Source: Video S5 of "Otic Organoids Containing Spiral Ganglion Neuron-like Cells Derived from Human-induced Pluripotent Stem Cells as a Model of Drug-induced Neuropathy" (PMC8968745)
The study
The authors grow otic (inner ear) organoids from human induced pluripotent stem cells (line WD39 for the main analyses). The organoids carry spiral ganglion neuron-like cells on their surface, and the authors test how these cells respond to drugs.

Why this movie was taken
It belongs to the live-imaging experiment with cisplatin, a chemotherapy drug that can cause hearing loss in patients. Organoids cultured for more than 45 days received 100 µM cisplatin or, as control, the same volume of PBS. Videos S5 and S6 are cited together for this experiment; the file has no descriptive caption and the frames carry no treatment label, so it is unsure whether this one is the control or the cisplatin-treated organoid. Green is EGFP delivered by AAV5 under the human synapsin-1 promoter, which labels neurons (cell bodies and neurites). Single panel; each frame is a confocal z-stack converted to a full-focus image. The printed clock runs from 0:00 to 48:00 over 49 frames, about one per hour. Scale not given.

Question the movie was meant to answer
What happens, if anything, to the brightness, size and shape of the labelled cell bodies and to their neurites over 48 hours in this condition?

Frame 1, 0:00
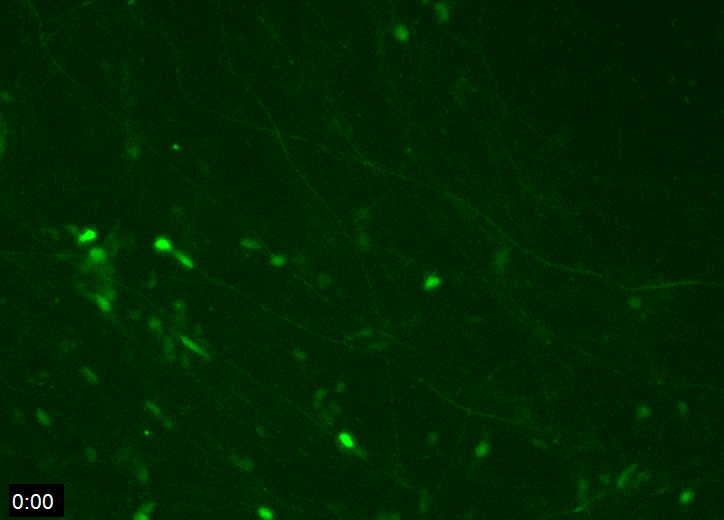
Neurons on the surface of this otic organoid are making EGFP from the synapsin-1 promoter, and because EGFP is soluble it fills both cell bodies and neurites. In the inner ear, spiral ganglion neurons are bipolar: one process reaches the hair cells, the other carries the signal to the brainstem. These organoid cells are modelled on them, though the label marks neurons in general and does not prove that identity.

The experiment asks whether such neurons keep their form and signal over 48 hours. Cisplatin is known to crosslink DNA, block transcription and raise oxidative stress, which can lead to neurite breakdown and apoptosis. A dying neuron could shrink, bead its neurites or lose EGFP through a leaky membrane; PBS should cause none of this directly. Which treatment this organoid received is unknown.

At 0:00 the network looks largely intact. Labelled somata are scattered, with a loose cluster at the left; some are compact and oval, others spindle-shaped, and a few taper toward a process. Long, faint neurites run smoothly between them and cross, one thickening at the right where several axons may bundle. A few somata far outshine the rest, probably from differences in vector copies, promoter activity or depth, so brightness alone does not rank their health.

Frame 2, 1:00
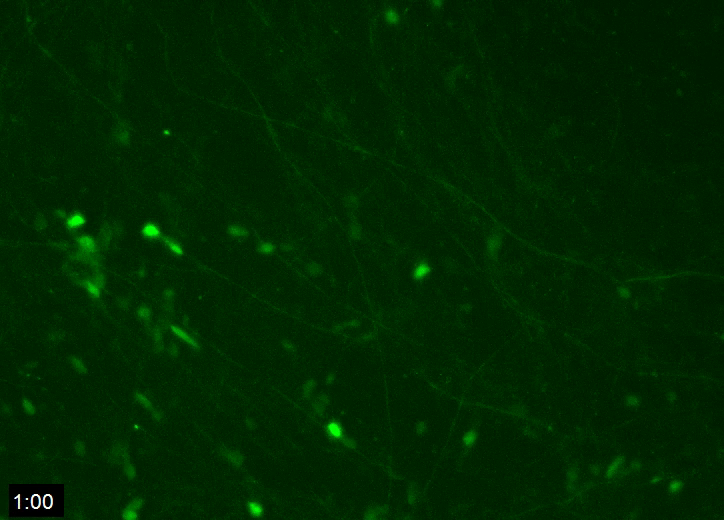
The neurons hold their form through the first hour. Each bright soma can be matched to itself with about the same size, shape and relative brightness, including the round cell touching a spindle-shaped neighbour and the slender cell below them. All somata and crossing neurites shift together with their spacing kept, so the organoid or stage moved as a whole and no neuron migrated.

The fine process leading away from the spindle-shaped neighbour can now be followed further as a continuous line. Part of it was already visible, and other faint neurites also look clearer, so a slight change in focus is more likely than an hour's outgrowth. No neurite has visibly beaded or broken, and EGFP stays inside the cells, so their membranes are probably intact.

This does not reveal the treatment: cisplatin must enter cells and form DNA adducts, and the resulting death usually takes many hours.

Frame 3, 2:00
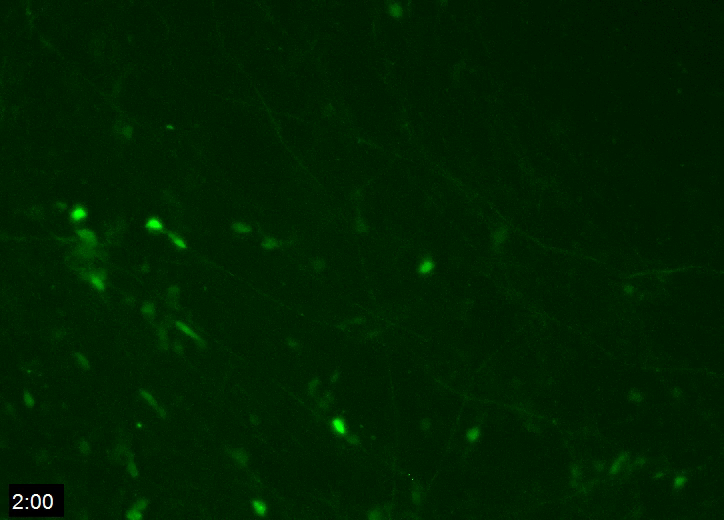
The neurons keep their cell bodies through the second hour, while the EGFP signal weakens across the whole network. The brightest somata are all still present, with nearly the same outlines and spacing, and the slender cell is as elongated as before. The neurites have faded most: the long crossing fibres are now patchy, and the process leaving the spindle-shaped neuron is fainter but can still be followed along the same path.

Early neurite breakdown would be expected to leave beads, gaps or retracting ends in particular processes, and none is clear here. Diffuse somata and the background between cells dim too, so a focus shift or photobleaching probably explains most of the change. Blocked synthesis is a poor explanation, because EGFP typically lasts a day or more in cells, so an hour without new protein should remove little. Thin neurites hold little EGFP and would drop below detection first. Neither treatment is favoured yet.

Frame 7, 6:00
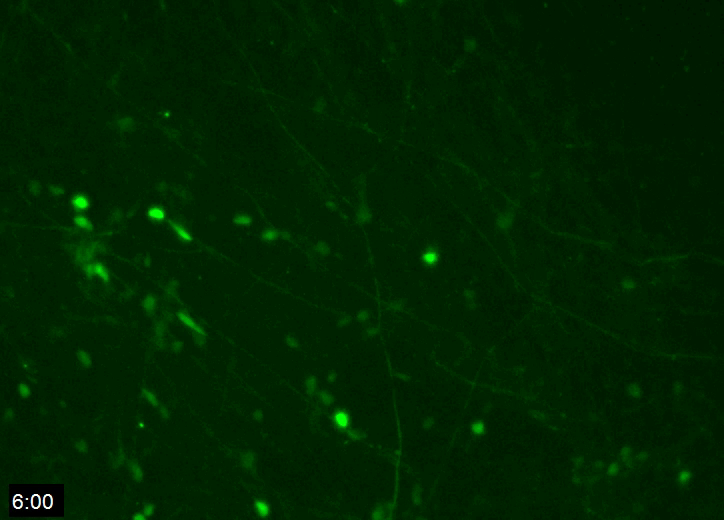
The neurons keep their network through six hours, and no labelled soma is clearly lost. The neurites faded again at 4:00 but are clearer by 6:00, including the process trailing from the spindle-shaped neuron. This recovery makes photobleaching a poor explanation for the earlier dimming and favours changing focus or optical conditions. The long fibre descending through the centre is now continuous and prominent. Parts of it were faintly visible before, so it has probably come into better view or shifted slightly, rather than growing its full length in an hour.

Some somata look more compact: the cell beneath the brightest neuron of the left cluster is better defined, and an elongated cell in the lower-right group looks rounder. Real rounding would suggest weakened adhesion or cytoskeletal contraction, possible early stress, but tilt or focus could also produce it. The spindle-shaped and slender neurons remain elongated, and no neurite is clearly breaking up, so the treatment is still undecided.

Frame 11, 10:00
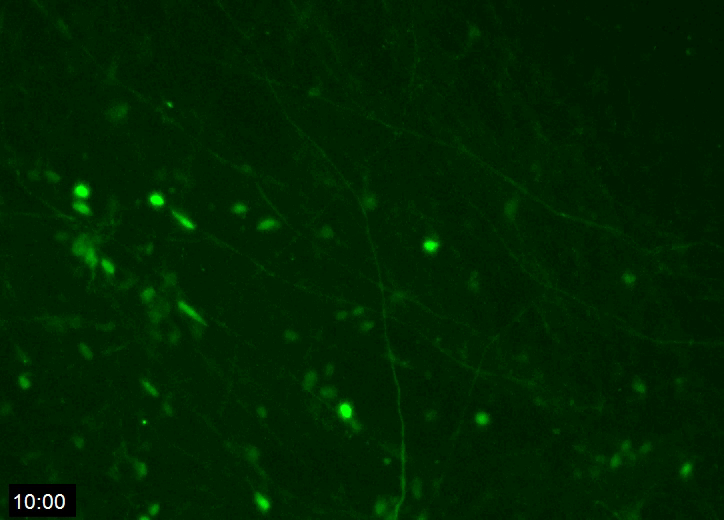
The neurons keep their cell bodies and neurites through ten hours, while two cells appear to change position. One soma in the left cluster lay against the diffuse cluster at 6:00, draws clear of it by 9:00, and remains a separate compact oval at 10:00. A small, dim, elongated body lying to the right of the descending fibre comes to lie against that fibre by 9:00 to 10:00. Both move more than the shared shift of their neighbours, so these cells may be moving their cell bodies, though local tissue deformation or a change in depth is also possible.

The long descending fibre is brighter and can be followed much further up, while the bright somata and most other fibres change little. Uniform brightening of EGFP is therefore unlikely; slight repositioning into focus, neurites bundling together, or more EGFP filling this one fibre fit better than new growth.

The possible rounding in the lower-right group has not progressed: cells there look oval again, weakening the early-stress reading. Without clear soma loss or neurite fragmentation, the neurons look intact. That fits PBS, but cisplatin death could still lie ahead.

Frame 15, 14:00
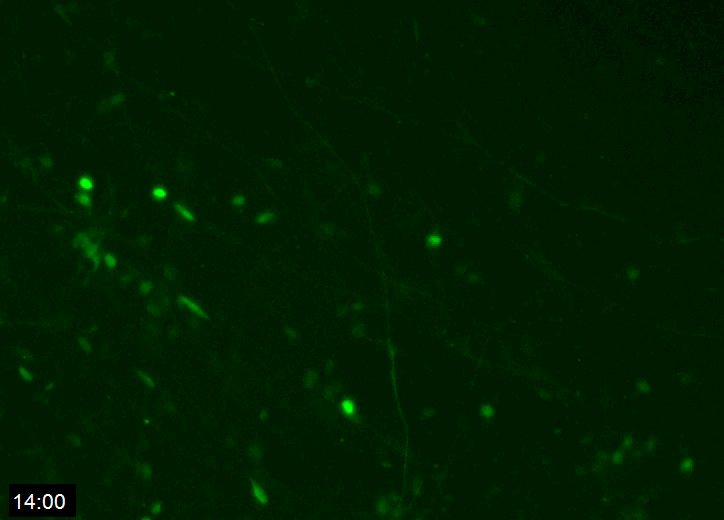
The neurons keep their cell bodies through fourteen hours, while a few small cells move or change shape. The dim body resting on the descending fibre becomes triangular at 12:00, and from 13:00 a thin strand joins it to a soma on the fibre's left. Above the central pair, a dim soma gathers from two linked parts on a fine strand at 11:00 into one compact body at 13:00, as a cell body drawn along its process would, though overlap could also do this. Near the lower left, a small tapered body appears at 13:00. The soma that left the cluster has stayed beside it.

Neurite signal drops abruptly in the last hour: the upper-right fibre is reduced to segments and the process trailing from the spindle-shaped neuron nearly vanishes. Somata and the background dim as well, so this is probably another optical dip; no clear beads or retracting ends appear, but only recovery can exclude fragmentation.

Two larger somata near the lower left, one at the edge and one lowest in the field, go from oval to slimmer and tapered. Tilt could do this, and it is the opposite of rounding before death. No bright soma has been lost, so the treatment remains undecided.

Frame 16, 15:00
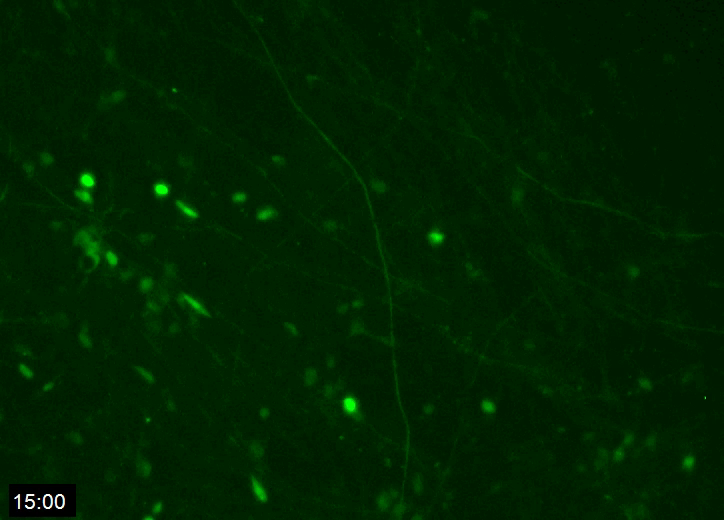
The neurons still have their neurite network at fifteen hours, so the loss of signal at 14:00 was not fragmentation. The descending fibre is again continuous through nearly the whole field and its upper part is brighter than before, the upper-right fibre runs to the edge, and fine processes reappear around the left cluster and beyond the spindle-shaped neuron. They return along their earlier paths, and many at once. Severed axons would not regrow and rejoin like that within an hour, so focus or optical conditions probably caused the dip.

The strand between the descending fibre and the soma on its left is now thicker, and that soma has become triangular toward it, while the small body that rested on the fibre's other side is no longer distinct. It may have been drawn into the strand. The small tapered body near the lower left grows brighter and now trails a fine process. The lowest tapered soma is still slim, but the one at the left edge looks more oval again, so its slimming was probably tilt or focus.

One faint fibre to the right of the descending one looks dotted. These could be normal varicosities or early beading; only persistence or spread would suggest degeneration. The treatment remains undecided.

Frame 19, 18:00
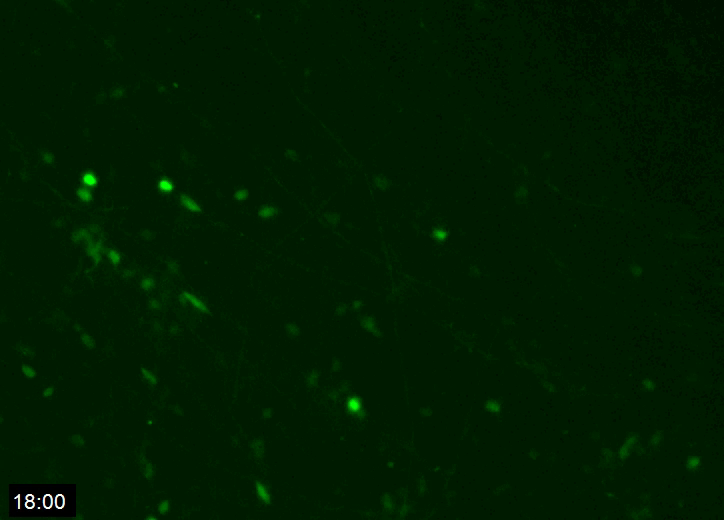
The neurons keep their bright cell bodies through eighteen hours, but a few dimmer cells are moving or changing shape. Beside the descending fibre, the strand that joined a soma to that fibre at 15:00 lets go of the fibre: by 17:00 there is one compact, elongated body pointing along the strand's path, and it stays there at 18:00. This resembles a cell body pulled into its leading process, as in migrating neurons, but the small body that earlier rested on the fibre may also have merged with it from the other side. A dim soma above the central pair shifts beyond the shared drift, mostly in the last two hours. Near the lower left, the recently appeared tapered body has become a compact, bright soma with a fine process. The spindle-shaped neuron beside the round bright one looks broader, which could be mild contraction or tilt.

Neurites dim at 16:00, recover at 17:00 and dim again with the background, fitting another optical dip. However, the descending fibre stays at about half its 15:00 contrast at 17:00 while other neurites recover almost fully. It may have left focus, unbundled or lost EGFP, but it remained continuous. The dotted fibre shows no clear spread, so the treatment remains undecided.

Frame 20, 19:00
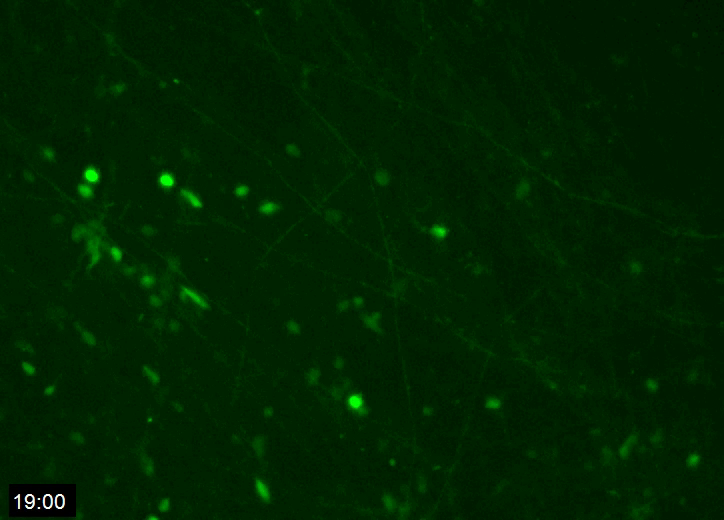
The neurons still have a connected neurite network at nineteen hours, so the dimming at 18:00 was another optical dip rather than axon loss. The descending fibre can again be followed through most of the field, the upper-right fibre runs to the edge, and a short fibre crossing near the centre reappears. All return along earlier paths as the background rises too. The descending fibre is the exception in strength: with the background as high as at 15:00, the upper-right fibre is fully as clear as then, but the descending one keeps less than half its contrast. It is continuous and unbeaded, so unbundling or leaving the focal layer fits better than degeneration, though a real loss of EGFP from this fibre is not excluded.

The spindle-shaped neuron looks slimmer and more rod-like again, so its broadening at 18:00 was probably tilt or focus, not contraction. The soma that shifted beside the descending fibre keeps its place but looks more angular, perhaps because it is extending short processes or because its faint edges are now visible. The bright somata persist without clear shrinkage, and no neurite shows spreading beads. The neurons appear intact, but the treatment remains undecided.

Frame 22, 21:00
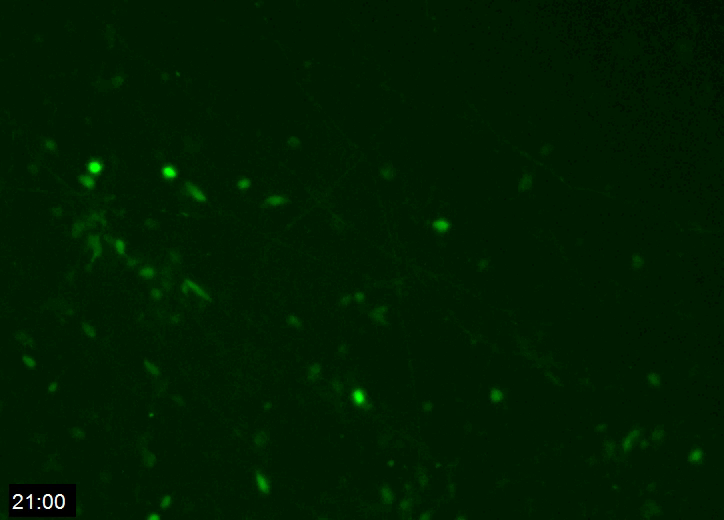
The neurons keep their cell bodies through twenty-one hours, while neurite signal falls in two steps, at 20:00 and further at 21:00. The upper-right fibre is reduced to short segments and the descending fibre to a trace, but what remains lies on the earlier paths, without clear beads or retracting ends. Dim somata and the background fade too, so another optical dip fits better than axon loss, though only recovery can confirm it.

A few somata change outline more than their neighbours. The slender neuron becomes thinner, and a faint lobe at its upper end, already present at 19:00, now stands out as a hook; this may be a bent process or an overlapping cell. The oval soma to the right of the spindle-shaped neuron draws out into tapered ends, which could be early process extension or tilt. The shifted cell beside the descending fibre stays angular, modestly favouring real short processes. No bright soma is lost, so the treatment remains undecided.

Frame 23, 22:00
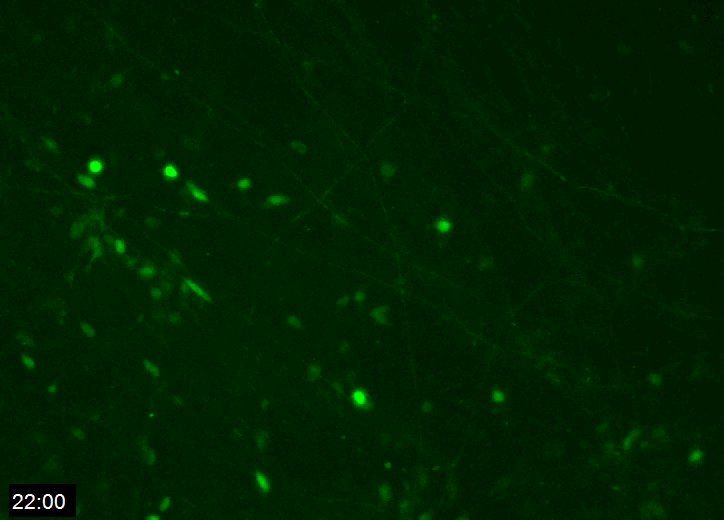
The neurons still have their neurite network at twenty-two hours, so the two-step fading at 20:00 and 21:00 was another optical dip rather than axon loss. The upper-right fibre again runs to the edge, and the crossing fibres near the centre and fine processes around the left cluster return along earlier paths as the background rises. The descending fibre recovers only partly, but can be followed as a thin line without clear beads or retracting ends.

The hook on the slender neuron now looks like a dim patch beside its upper end, so an overlapping cell is more likely than a bent process. The oval soma right of the spindle-shaped neuron has shorter tapers, weakening the idea of process extension. A faint soma above it shifts by roughly half its width while its neighbours barely move, which could be soma movement or a change in depth. The bright somata persist without clear shrinkage, so the treatment remains undecided.

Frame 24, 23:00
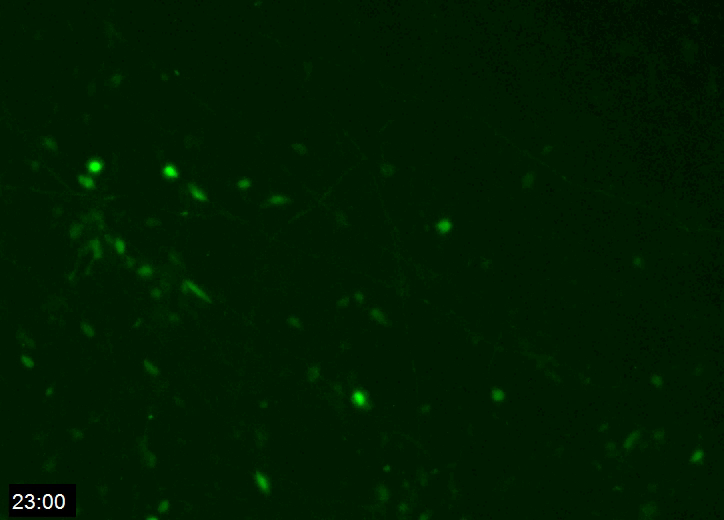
The neurons keep their bright cell bodies through twenty-three hours, but one smaller labelled soma near the lower left is fading and shrinking. Its brightness falls faster than that of its neighbour and its outline covers about three quarters of the area it had an hour earlier. It could be sinking out of the imaged layer or dying; its small size fits either.

Neurite signal falls again, unevenly across the network. The upper-right fibre is reduced to faint segments and the descending fibre to a broken trace, but the crossing fibre near the centre, the process trailing from the spindle-shaped neuron and fine processes below the left cluster can still be followed. The background fades too, so another optical dip, perhaps with a slight tilt, is more likely than axon loss. No clear beads or retracting ends appear, though recovery is needed to confirm this.

The shifted cell beside the descending fibre goes from angular to a smoother, elongated oval. It may have withdrawn short processes, but the dimming could also hide its faint edges. The oval soma right of the spindle-shaped neuron looks tapered again; this back-and-forth fits tilt or focus better than steady process extension. One fading cell does not decide the treatment.

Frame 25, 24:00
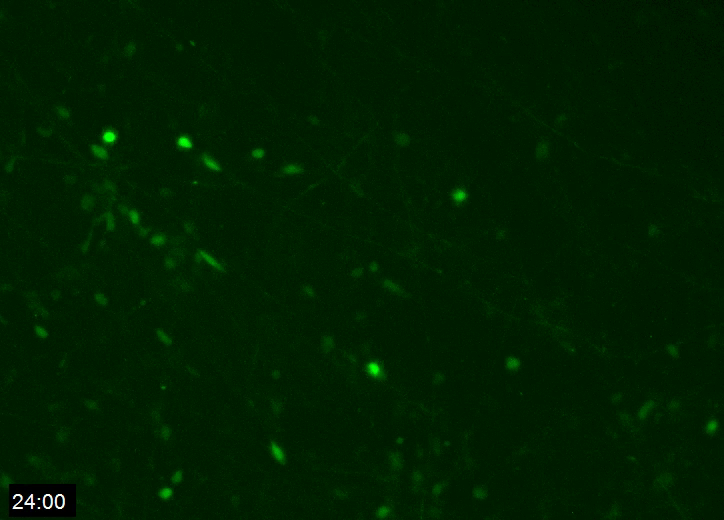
The bright neurons keep their cell bodies through twenty-four hours, but their neurites come back only in part and one smaller soma near the lower left has almost lost its signal. That soma drops to less than half its brightness relative to its neighbour in the last hour and is now a faint, narrow streak. It could have left the imaged layer as the organoid moved, or be dying and losing EGFP; nothing here separates the two.

The whole field shifts much further than in the last hour, with soma spacing kept, so the bright somata now at the lower margin were carried into view and did not newly switch on EGFP. The background rises, and a fibre in the lower right can be followed further, yet the descending fibre is almost undetectable where the shift should have carried it. A uniform optical dip does not explain that fibre well: it may have left focus as the organoid moved or tilted, unbundled, or begun to degenerate. No clear beads or retracting ends mark its path.

A small dim body below the left cluster shifts by about its own length relative to its neighbours and shrinks to a spot beside a faint dotted trail. It could be a moving cell or a neurite swelling. The shifted cell beside the descending fibre stays put but looks longer and tapered. Treatment remains undecided.

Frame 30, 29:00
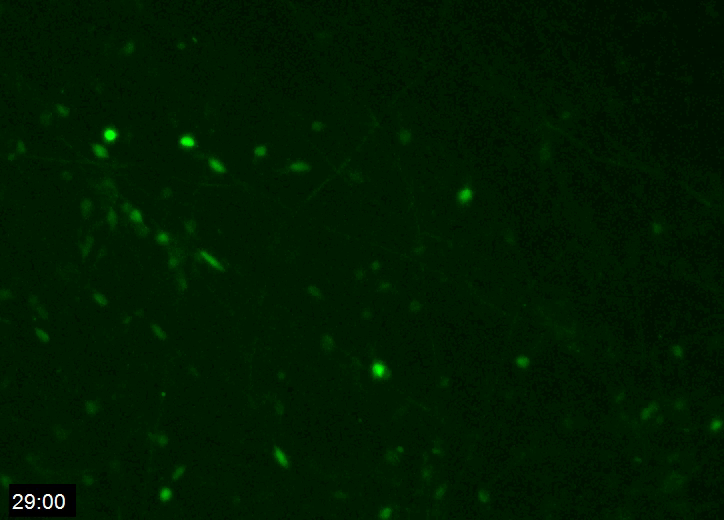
The bright neurons keep their cell bodies through twenty-nine hours, but the long, tapered cell near the former path of the descending fibre becomes two bodies. It looks two-lobed at 25:00, stretches into two linked parts at 26:00, and from 27:00 shows as two small, dim somata with a gap between them that persists at 29:00. Two overlapping cells moving apart fits best: a second body had lain on the fibre and joined this soma through a strand before the two became one outline at 17:00. Division of an immature cell is possible, but no rounding preceded it and mature neurons do not divide. Apoptotic fragmentation is less likely, since both bodies stay compact and stable.

The small soma that faded near the lower left is gone apart from a speck, so one labelled cell has either left the imaged layer or died. Its neighbours persist.

Fine crossing neurites near the centre remain continuous, and the upper-right fibre returns as a faint, smooth line, so the network has not broken down generally. The descending fibre does not convincingly recover, and the lower-right fibres fade as the background on that side darkens, probably from tilt or focus. Local axon loss remains possible, and the treatment is undecided.

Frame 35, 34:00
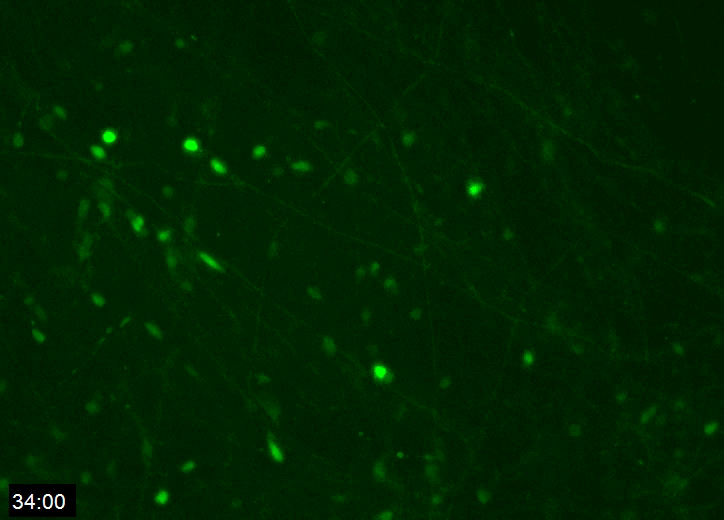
The neurons still have their long-range neurite network at thirty-four hours: the descending fibre, barely traceable since 24:00, can again be followed as a thin line through much of the field. The upper-right fibre again runs to the edge, and crossing fibres near the centre return on earlier paths. Most of this recovery comes in the last hour, as somata and background brighten together, so focus or optical conditions probably changed; regrowth could not rebuild so much that fast. The other fibres are as clear as they have ever been, but the descending one has only about a quarter of its 15:00 contrast. It has not fragmented, yet it stays selectively weak.

Several small cells begin to move. Near the upper centre, a compact soma stretches at 33:00, and by 34:00 a separate small swelling lies ahead of it. A dim soma low in the field and left of centre moves by more than its own length in the last hour. A bright soma right of centre shifts by about half its width, mainly in the last two hours.

Below the left cluster, the dotted trail is clearer, with several small swellings in a line: local beading or normal varicosities. Bright somata persist without shrinkage. Such an intact network modestly favours PBS, but resistance or delayed damage remains possible.

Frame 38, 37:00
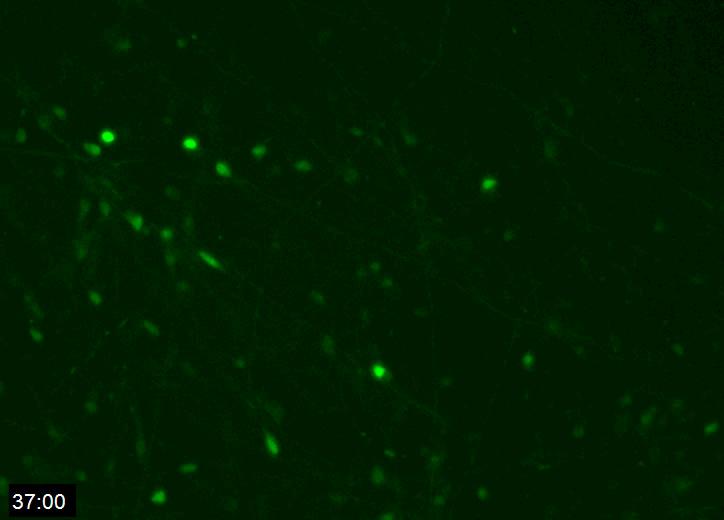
Several neurons or immature neuron-like cells are moving their cell bodies within a network that otherwise holds its position. The clearest is near the upper centre: the swelling ahead of the small soma brightens by 36:00 as the soma shrinks and creeps forward, a third body appears further on, and by 37:00 the original place is empty, with signal in the two forward positions. In migrating cortical interneurons a swelling likewise forms in the leading process before the cell body moves into it (PMC7642122), so one cell advancing in steps is the likeliest reading, though cells changing depth could mimic it.

The bright soma right of centre moves nearly one soma width further by 36:00 and then almost stops; its neighbours barely shift, so local tissue movement is unlikely. The dim soma below and left of centre travels further, toward the left cluster. The spindle-shaped neuron begins to draw away from its round neighbour, widening their separation by about a fifth.

Neurites weaken at 36:00 and further at 37:00 as the background falls, so another optical dip is likely. The dotted trail has not clearly spread. Sustained soma movement probably requires a working cytoskeleton and energy supply, which suggests these cells are viable but does not settle the treatment.

